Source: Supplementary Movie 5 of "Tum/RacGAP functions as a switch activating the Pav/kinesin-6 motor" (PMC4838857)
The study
The authors purify full-length Drosophila centralspindlin (the kinesin-6 Pav together with the RacGAP Tum), and each protein separately, from baculovirus-infected sf9 insect cells, and test how they bind, bundle and move microtubules in vitro. They also examine Pav in cultured S2 cells.

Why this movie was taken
It is a control for an antibody lifting version of the gliding assay. There are no cells. The coverslip was treated with dimethyl-dichlorosilane (DDS) and the buffer contained 0.2% Pluronic F127. His-tagged centralspindlin was used, but no anti-His antibody was put on the glass; in companion movies that antibody is used to catch and hold the motor. Fluorescent microtubules and 1 mM ATP are then added to the chamber. Single panel, fluorescence microscopy; the only label is on the microtubules, shown here in green (probably a display colour). Thirty frames; frame interval and scale are not given, and no clock or scale bar is visible in the first and last frames.

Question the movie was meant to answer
On this treated glass without antibody, what, if anything, do fluorescent microtubules do at the surface over time?

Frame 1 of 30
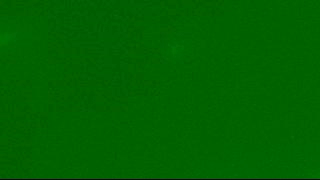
Centralspindlin, two Pav kinesin-6 motors joined to two Tum RacGAP subunits, is known from dividing cells to crosslink antiparallel microtubules in the central spindle and help position the cleavage furrow. In a gliding assay the motor is fixed to glass: its heads bind a microtubule, hydrolyse ATP and step toward the plus end, so the filament is pushed along with its minus end leading. That requires both a grip on the microtubule and an anchor on the surface. Here the anchor is left out. Silanised glass is hydrophobic, so Pluronic F127 adsorbs by its middle block and raises a polymer brush that normally keeps proteins off; without anti-His antibody, the tagged motor should have nothing to hold it. The control therefore asks whether motor or microtubules stick to this surface anyway.

At the start, no microtubule is evidently held on the glass: the labelled-tubulin signal is an almost even haze, with no sharp filaments and only a couple of faint, diffuse patches. The haze probably includes microtubules or free tubulin in solution above the focal plane, and the patches may be out-of-focus filaments or small aggregates. A single empty field cannot separate failed capture from scarce microtubules or poor focus; the antibody-coated companion movies must supply that comparison.

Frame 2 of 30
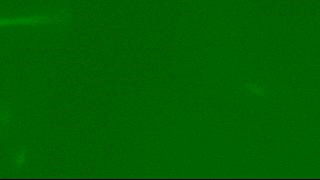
Microtubules are present near the glass, but they appear to be passing by in solution rather than being captured. A straight, elongated signal, probably one microtubule or a small bundle, has come into view at an edge of the field. It is sharper at the end cut off by that edge and fades into blur at the other, as expected if the filament is tilted out of the focal plane or moved during the exposure. One of the two earlier patches lay at the same edge, a little to one side of it, and could be the tip of the same filament before it swung further into view; the other patch is gone, and new diffuse ones lie elsewhere. Nothing stayed in place for even one interval.

A gliding microtubule would be held flat by several motors, stay in focus and advance along its own axis. A sideways shift of one signal and replacement of the other fit Brownian motion or residual flow better, though with an unknown frame interval a brief touch on the surface could be missed. The filament makes a lack of microtubules a less likely reason for the nearly empty first frame.

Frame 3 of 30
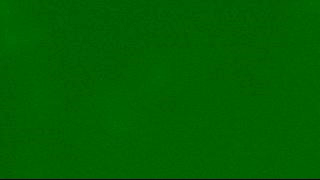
The microtubule seen near the glass was not held in focus: one interval later its straight signal is gone, along with the smaller patches, leaving only very faint, broad glows over an unchanged haze. One of these glows lies at the edge the filament had entered from, beside its old path, so the filament may have drifted sideways and out of focus there rather than left; it could equally be another filament. Either way it behaves as expected if no motor holds it. A microtubule bound along its length by several anchored motors would be hard to lose this way, because all of its attachments would have to release together.

Gliding is a weaker explanation. The filament did reach the edge of the field and could have slid out along its axis, but that would not remove the separate patches elsewhere. Bleaching or disassembly of every object within one interval is also unlikely, particularly as the haze persists. A shift in focus could blur them all at once, so a sharp filament in a later frame would help exclude that.

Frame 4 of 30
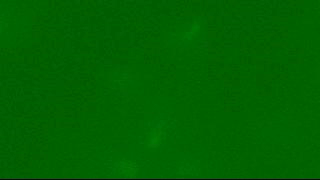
Microtubules still reach the layer near the glass from solution, but none has visibly settled on it. Several new patches of tubulin signal have appeared where the previous frame was almost blank. Two are short and elongated, pointing along similar slanted directions, and the rest are round and diffuse. The elongated ones are probably filaments or small bundles tilted out of focus, so that only part of their length shows; the round ones could be filaments further from focus or aggregates. One broad glow at the edge lies close to a glow of the previous frame and may be the same filament, lingering out of focus and slightly displaced.

The arrival of the others at separate places, with no track leading in, suits diffusion or drift through the liquid better than gliding. Any centralspindlin in solution could still bind and even crosslink these filaments, but a motor without an anchor has nothing to push against and cannot drive a microtubule steadily across the glass. The returning signal argues against bleaching or loss of microtubules, but with no crisp filament, a focus set slightly off the surface remains possible.

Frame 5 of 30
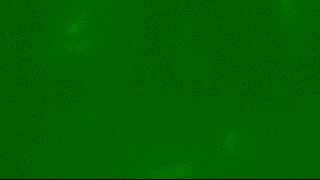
The microtubules near the glass have turned over again, so the surface still shows no sign of holding them. The brighter tubulin patches of the previous frame are gone from their places, and a similar number have appeared: a compact spot with a fainter neighbour, a diffuse oval, and two elongated signals cut off by opposite edges of the field. One of the elongated signals now covers the place of a faint round glow at the bottom edge, so that glow may be the same filament coming into focus and lying flatter, or one passing over it by chance. The two elongated signals are probably filaments or small bundles, and they lie at very different angles, so the similar slants seen one frame earlier were probably chance rather than alignment by flow.

Free filaments that tumble and diffuse in and out of the focal layer would give this mixture. Slow drift could contribute, but too much moves between frames to match most filaments. The paired spots could be two filaments close together, or parts of one crossing focus; nothing here shows that centralspindlin has crosslinked them. Steady numbers with almost complete replacement suggest exchange with the solution, not accumulation on the glass.

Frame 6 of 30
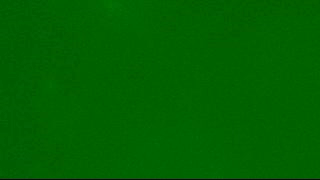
The microtubules near the glass have left again without leaving any behind: every tubulin patch of the previous frame is gone, including the compact pair and both elongated signals, and only two very faint glows remain at new places over the unchanged haze. My earlier remark about steady numbers was premature, since the count swings between several objects and almost none.

Such swings are expected when a few filaments wander independently through a thin focal layer. If centralspindlin were sticking to the silanised, Pluronic-coated glass and catching microtubules, each arrival should add to a growing set that persists or glides; instead the layer has emptied for a second time. Brief touches shorter than one interval remain possible, as does a small focus shift that blurs everything together. The near-blank frame is therefore consistent with a lack of anchoring, but says nothing about whether the motor itself is active or bound to filaments in solution.

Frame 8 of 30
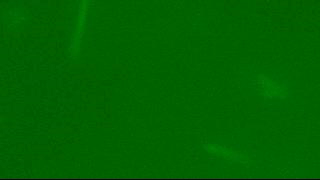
One microtubule, or a thin bundle, may have stayed near the glass long enough to be followed, and its movement looks like free diffusion. A faint glow at the field's edge is followed by a short filament with a crisp inner end. Now a longer filament lies at a similar angle but shifted sideways, with its inner end blurred and the part nearer the edge sharper. If it is the same filament, it has rocked through the focal layer while moving across its own axis. Motors held on the glass would push it lengthwise and keep it flat, so this fits Brownian motion, perhaps with some drift, better than gliding.

A second elongated filament has also appeared where the glass was blank. A broad diffuse patch to the right lies close to a fainter one of the frame between, so it is probably the same object brightening as it nears focus; it too moved mostly across the direction in which it is stretched. The partly sharp filament makes a lasting focus error less likely as the cause of the earlier near-empty frames. A transient touch by one end remains possible, but no filament has clearly settled.

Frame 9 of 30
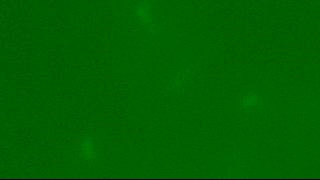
The microtubule that may have lingered at the field's edge has not been held: both elongated filaments are gone from their places, and only short, blurred tubulin patches remain, most of them where the glass was blank before. If that filament was the same one across the previous frames, its stay was brief, as expected for a rod wandering through the focal layer without an anchored motor to grip it.

One compact patch lies close to the broad diffuse one of the previous frame and continues its earlier shift in roughly the same direction and by a similar distance, about a fourteenth of the field width or less than a filament length. It is probably the same filament or aggregate, displaced and turned so that less of its length shows, though a new arrival is possible. It changed both place and shape, unlike a microtubule pinned to the glass, and it moved mostly across its long axis, unlike a gliding one. Any centralspindlin that adsorbed despite the Pluronic is evidently too sparse or too weakly attached to keep these filaments in place from one frame to the next.

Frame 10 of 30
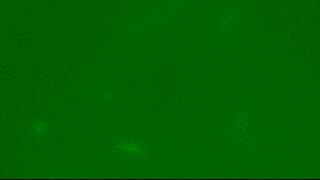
The microtubules near the glass keep moving or exchanging with the solution, and none is held. The object on the right that could be followed through the previous frames has probably shifted again: a faint glow lies a further short step along the same path. If so, it has stayed near the focal layer for four frames, brightening and then dimming, while moving by similar steps in one general direction. That suits slow drift with diffusion through the layer; the object changed shape and moved largely across its length, so motors on the glass are a poor account. A faint, broad streak also overlaps the place of the uppermost patch one frame earlier and may be that filament further out of focus.

Elsewhere, a short, elongated signal, probably a tilted filament or small bundle, lies almost crosswise to the upright patch that was nearest to it. If they are the same filament, it has both turned steeply and shifted by more than its visible length. In other kinesin assays, a microtubule held by a single motor can swivel about that attachment, but it would keep one fixed point. These two signals share none, so even a one-motor tether is unlikely, and free tumbling fits better. It could equally be a new arrival, since a compact spot on the other side of the old patch might instead be its successor. Nothing has accumulated or glided.

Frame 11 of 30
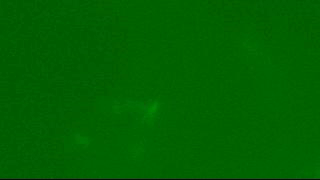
Microtubules continue to pass through the layer near the glass without being held there. The brightest tubulin signal is now a short, slanted one where the surface was blank, with a much fainter arm running off at a steep angle. These could be two filaments overlapping at different depths, or one that swung during the exposure. Centralspindlin is known to crosslink microtubules, so a joined pair is possible, but one frame cannot tell linkage from chance overlap; if they move together next, linkage becomes more likely.

A faint glow remains close to where the elongated signal lay one frame earlier. That filament may be tilting or rising out of focus, or another may have arrived there. Even if it is the same one, it has lost its shape and most of its brightness, whereas motors gripping it along its length would have kept it flat and sharp. The compact patch to the left also lies on previously blank glass, so exchange with the solution still fits best.

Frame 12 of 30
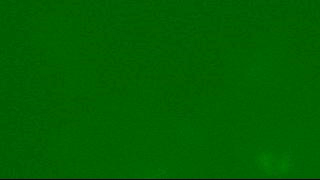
The microtubules near the glass have been lost to the solution again: the bright slanted signal, its faint arm and the compact patch have all vanished within one interval, leaving even haze where they lay. I had hoped to see whether the signal and its arm travelled together as a linked pair, but neither can be followed, so crosslinking by centralspindlin stays untested here.

The only clear tubulin signal is now a diffuse double patch near a corner of the field that held just a faint glow at its margin before. That glow may have drifted inward, or a new object may have sunk toward the focal layer. Its two blurred lobes could be two filaments, parts of one bent or tilted bundle, or an aggregate. Being out of focus, it is probably not lying flat on anchored motors. A much weaker glow at the bottom edge, well to the left, may be the faint one that lay just above it one frame earlier, displaced and still out of focus. This third near-emptying again argues against gradual capture by motor adsorbed to the Pluronic-treated glass.

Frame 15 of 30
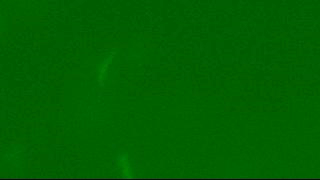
Most of the layer near the glass has emptied and refilled from solution, but a weak tubulin signal near the bottom edge has lingered. The double patch near the corner was lost within one interval. The faint glow at the bottom edge was still near its old place, and an elongated filament or bundle, lying nearly flat across the field, then came into focus there. Probably this is one filament that hovered out of focus and then sank into the focal layer. It is the longest stay so far, yet it shifted at each step and was never both sharp and still, as a microtubule gripped by anchored motors would be. A weak, brief tether cannot be excluded. Now the flat filament is gone, and a steep one, cut off by the same edge, lies well to its side. If it is the same object, it turned sharply and moved across its own axis, which suits free diffusion rather than motor-driven gliding; a separate arrival is equally possible.

The other filament, on glass that was blank one frame ago, looks slightly bowed. Microtubules are stiff over short lengths, so the bow probably reflects movement during the exposure or two overlapping filaments. In other gliding assays, motors can buckle a filament whose leading end is stuck, but this one has no earlier track or fixed point to suggest that.

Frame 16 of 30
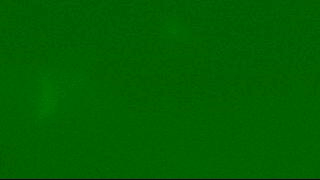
The microtubules near the glass have been released to the solution again, or were never attached: both the bowed filament and the steep one at the bottom edge are gone. The bowed filament's loss also weakens the idea that it was buckling against a stuck end, since a pinned tip should have kept some tubulin signal in place.

What remains is a broad, upright glow to the left, on glass that was blank, and a fainter one near the top. The left glow is roughly as long as the bowed filament but much wider and dimmer, so it is probably a filament or bundle lying above or below the focal layer. If it is the same filament, it moved mostly sideways by more than its own length while leaving focus, which suits diffusion or drift; motors on the glass would have driven it lengthwise and kept it flat. A new arrival is equally possible. Still nothing suggests that centralspindlin has gained a foothold on this surface.

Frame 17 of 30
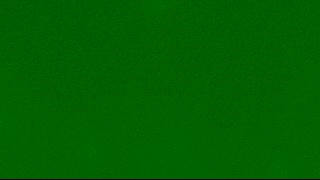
The layer near the glass is now almost free of microtubules: the broad upright glow on the left has gone without a remnant, and only a very faint one remains at the top edge, with perhaps another near the lower right corner. If the left glow was the bowed filament seen before it, that filament went from fairly sharp to blurred to undetectable over three frames, as expected for a rod drifting away in depth. A gliding microtubule would stay in focus until it ran off its motors or left the field.

The glow at the top edge may be the one seen lower down a frame earlier, displaced by diffusion or drift, but it is too faint to match. The even haze persists, so labelled tubulin probably remains in solution. With no sharp filament in view, a focus shift cannot be excluded here, but the simplest reading is still that nothing on this surface holds microtubules.

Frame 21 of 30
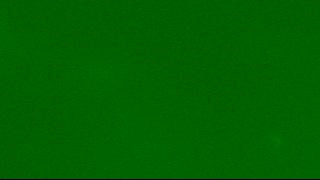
Microtubules still visit the layer near the glass, but more sparsely, and none has been held. A single round patch of tubulin signal came and went, the layer was then blank for one interval, two small patches and a fainter glow near the bottom edge followed, and now one compact patch lies toward the lower right with perhaps a very faint, broad glow at the upper left. Each appeared on blank glass, and none was in the same place one frame later.

The glow near the bottom edge was stretched out to about the length of the longer filaments seen earlier, so it was probably a microtubule or bundle lying well out of focus. No sharp rod has appeared over these frames. The round patches may be filaments seen nearly end-on or also out of focus, or small tubulin aggregates, so they say less about gliding than the earlier rods did. Fewer filaments in solution, a slight focus shift or chance could explain the sparseness; the steady haze makes strong bleaching less likely. If centralspindlin were slowly adsorbing through the Pluronic layer, capture should become more frequent with time, and no such trend is visible.

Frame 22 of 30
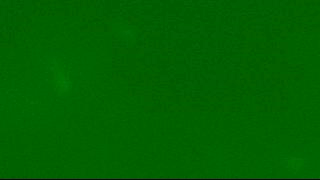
Microtubules are again entering the layer near the glass from solution, so the sparse spell before this was probably chance or a small focus shift rather than loss of filaments. An elongated, slanted tubulin signal has appeared on the left where the glass was blank, brighter at its lower end and fading upward. It is probably a filament or small bundle tilted through the focal layer, with one end nearer focus. A fainter patch, also slanted, lies toward the top, but two similar angles are too few to indicate flow.

The compact patch at the lower right has left its place, and a broader glow of similar strength now lies nearer the corner. If they are the same object, it moved by more than its own width while turning or shifting slightly in focus, as free diffusion or drift would allow; a new arrival is equally possible. Neither reading requires centralspindlin on the glass, and no microtubule has visibly settled or glided.

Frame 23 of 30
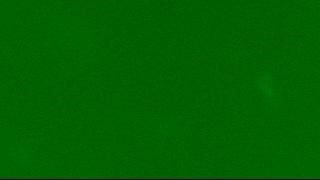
The glass has again failed to keep a microtubule: the slanted filament on the left has gone, leaving even haze, and so have the patches near the top and the lower right corner. A similar elongated tubulin signal now lies far to the right on previously blank glass, brightest partway along and blurred at both ends. It is probably a filament or small bundle whose middle lies nearest the focal layer, with perhaps another well out of focus at the lower left.

The new signal resembles the lost one in length and slant, so one filament carried across the field by residual flow is possible. Flow that fast would also have swept the other two patches out of view, so their loss cannot rule it out. Separate arrivals by diffusion explain the frame equally well. Gliding is a poor account, since the displacement runs across the filament's axis and spans several of its lengths.

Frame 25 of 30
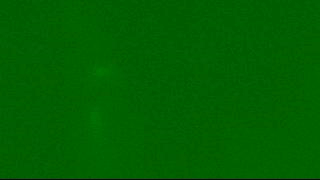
Microtubules keep exchanging between the solution and the layer near the glass, and even one lying nearly in the focal plane was not kept. After the right-hand filament disappeared, a straight, slanted filament or bundle came into focus at the upper left, with a compact patch nearer the centre and another signal cut off by the bottom edge. One interval later all three had left their places, and two short, dim patches lie on the left, one roughly flat and one upright.

The upper patch could be the slanted filament, now tilted and shifted by about its own length, but a new arrival is equally likely. The differing angles give no sign of alignment by flow. The fast rightward flow I considered before also gains no support, because the slanted filament has no obvious successor farther right, though loss from focus could hide one. Independent diffusion therefore fits better, with no evidence that centralspindlin is anchored and gliding microtubules.

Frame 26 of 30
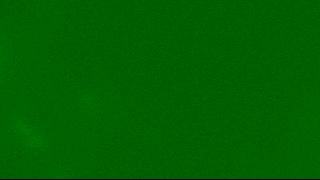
The microtubules near the glass have moved on again, and the layer still retains none. Both short patches of tubulin signal have left their places. A longer, slanted and blurred one now lies on previously blank glass toward the lower left, with a very faint patch between the two old positions and perhaps a dim glow at the left edge. The slanted signal is probably a filament or small bundle lying just out of focus. Its slight dip in brightness midway could mean two filaments end to end, but is too weak to suggest crosslinking by centralspindlin.

If the upright patch became the slanted filament, it turned and moved mostly sideways by more than its own length, which motors on the glass would not do. The faint patch could come from either old one. Any such pairing gives unequal shifts, so uniform drift is unlikely, although flow that varies with depth could contribute. Independent diffusion, including new arrivals, remains the simpler account.

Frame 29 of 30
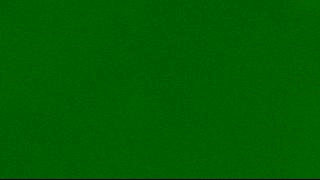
The layer near the glass has emptied once more, so close to the end of the movie the surface holds no more microtubules than at the start. The slanted filament at the lower left was lost within one interval. A short, faint signal with the opposite slant then appeared nearer the bottom left corner, followed by a steeper one cut off by the bottom edge, and now only very faint glows remain, one at the upper right corner and one near the middle.

If the three lower-left signals are one filament, it swung through a large angle while shifting, as a freely tumbling rod would; separate arrivals are equally possible. The last could have slid out along its axis, but no earlier track suggests gliding. The haze has begun to fade, by about 2% in displayed brightness over these three intervals, so bleaching, weaker illumination or a focus shift could be helping to hide dim filaments.

Without anti-His antibody, centralspindlin evidently does not capture microtubules stably here. In the companion movie with the antibody, many filaments lie on the glass throughout and some slide slowly along their own axes. The contrast supports the antibody as the needed anchor, though this field alone cannot show whether the motor is active or binding filaments in solution.

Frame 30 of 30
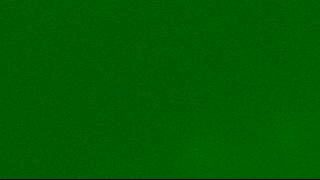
The movie ends with no microtubule visibly held on the glass. The layer stays essentially empty over this last interval: the very faint glow at the upper right corner is no longer distinct, and at most a broad, weak one lies toward the bottom, right of centre. That could be a filament well out of focus, but it is barely above the haze, so I would not count it as an arrival.

The haze is now about 5% dimmer than at the start, with most of the loss since about frame 23, and visible tubulin signals have become rarer, from roughly three per frame in the first third of the movie to between one and two in the last. Bleaching, weaker illumination, a focus shift or fewer filaments in solution could each contribute, as could chance. Capture by the surface would have done the opposite and built up signal in fixed places. Most of the haze remains, which suggests that labelled tubulin is still in solution. Across the sequence, microtubules came and went without accumulating or clearly gliding, so centralspindlin probably gained no effective foothold through the Pluronic layer. Attachments briefer than one interval, and motor activity in solution, remain untested.

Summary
Centralspindlin can push microtubules across glass only if its Pav motor heads grip the filament while the complex is anchored. Here Pluronic F127 on silanised glass should repel protein, and no anti-His antibody was added to catch the motor. Labelled microtubules behaved as expected without an anchor. They appeared near the glass as short-lived, mostly blurred rods and patches, then left. Frame 1 held only two faint patches. A straight filament appeared in frame 2 and was gone from its place by frame 3. Small groups came and went through frames 4–11, with a near-blank layer at frame 6. A two-lobed patch in frame 12 did not last. A bowed filament in frame 15 was gone by frame 16. Visits were sparse around frames 17–21, resumed in frames 22–26, and had nearly ceased by frames 29–30. Some objects probably stayed near the focal layer for several frames while moving: a patch on the right in frames 7–10, and a signal near the bottom edge in frames 12–14. Neighbouring signals in consecutive frames lie within an eighth of the field width of each other about twice as often as chance predicts, so not every signal is a new arrival. Sideways displacements, changing angles and defocus fit diffusion, perhaps with some drift. Frame interval is unknown, so these are frame numbers, not times.

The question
On this treated glass without antibody, microtubules do not visibly bind stably, accumulate or glide; they pass through the focal layer and return to solution. The movie answers this fairly clearly for stable attachment in this field. Only about 3% of the tubulin signal area overlaps from one frame to the next, close to the 2% expected by chance. In the companion movie of antibody-held centralspindlin the overlap is about 93%, and there some filaments slide slowly along their own axes while others stay put. So the assay can show capture and movement when the antibody is present. The comparison assumes similar focus, motor amount and frame interval. It answers only partly why. Touches shorter than one interval could be missed, small focus shifts cannot be excluded, and one field is a small sample. Nor does it show that the motor was active or present on the glass.

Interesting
First, the number of visible microtubules swings between several and almost none (frames 4–6 and 21–22), and falls from about three per frame early to between one and two late, while the haze dims by about 5%. The short-term swings are about as large as independent visits would give; I am moderately confident of that. The late decline could be bleaching, focus drift or loss of filaments from solution. In the companion movie of antibody-held Pav, filaments lost about 40% of their contrast yet stayed in place, so bleaching alone would not make held filaments come and go. Locked focus, fixed surface beads and faster imaging would separate these.

Second, some signals look compound: a bright rod with a faint arm in frame 11 and two lobes in frame 12. Centralspindlin might be joining microtubules in solution, but overlap, movement during exposure or aggregates are equally plausible, so my confidence is low. Two-colour microtubules, with and without the motor, would test whether pairs travel together.

Third, no filament was seen pivoting about a fixed point, suggesting that even single-motor tethers are rare or brief. The signal near the bottom edge in frames 12–14 is the best candidate for a loose, brief tether, but it shifted each frame and was mostly out of focus. Single molecules of a related kinesin-6, human MKLP1, mostly bind microtubules without moving (PMC9581516), so a lone adsorbed motor might hold a filament without gliding it. Confidence is low to moderate because of the coarse sampling. Rapid TIRF imaging of labelled centralspindlin, with AMP-PNP (which usually strengthens kinesin binding) replacing ATP, could reveal weak adsorption.

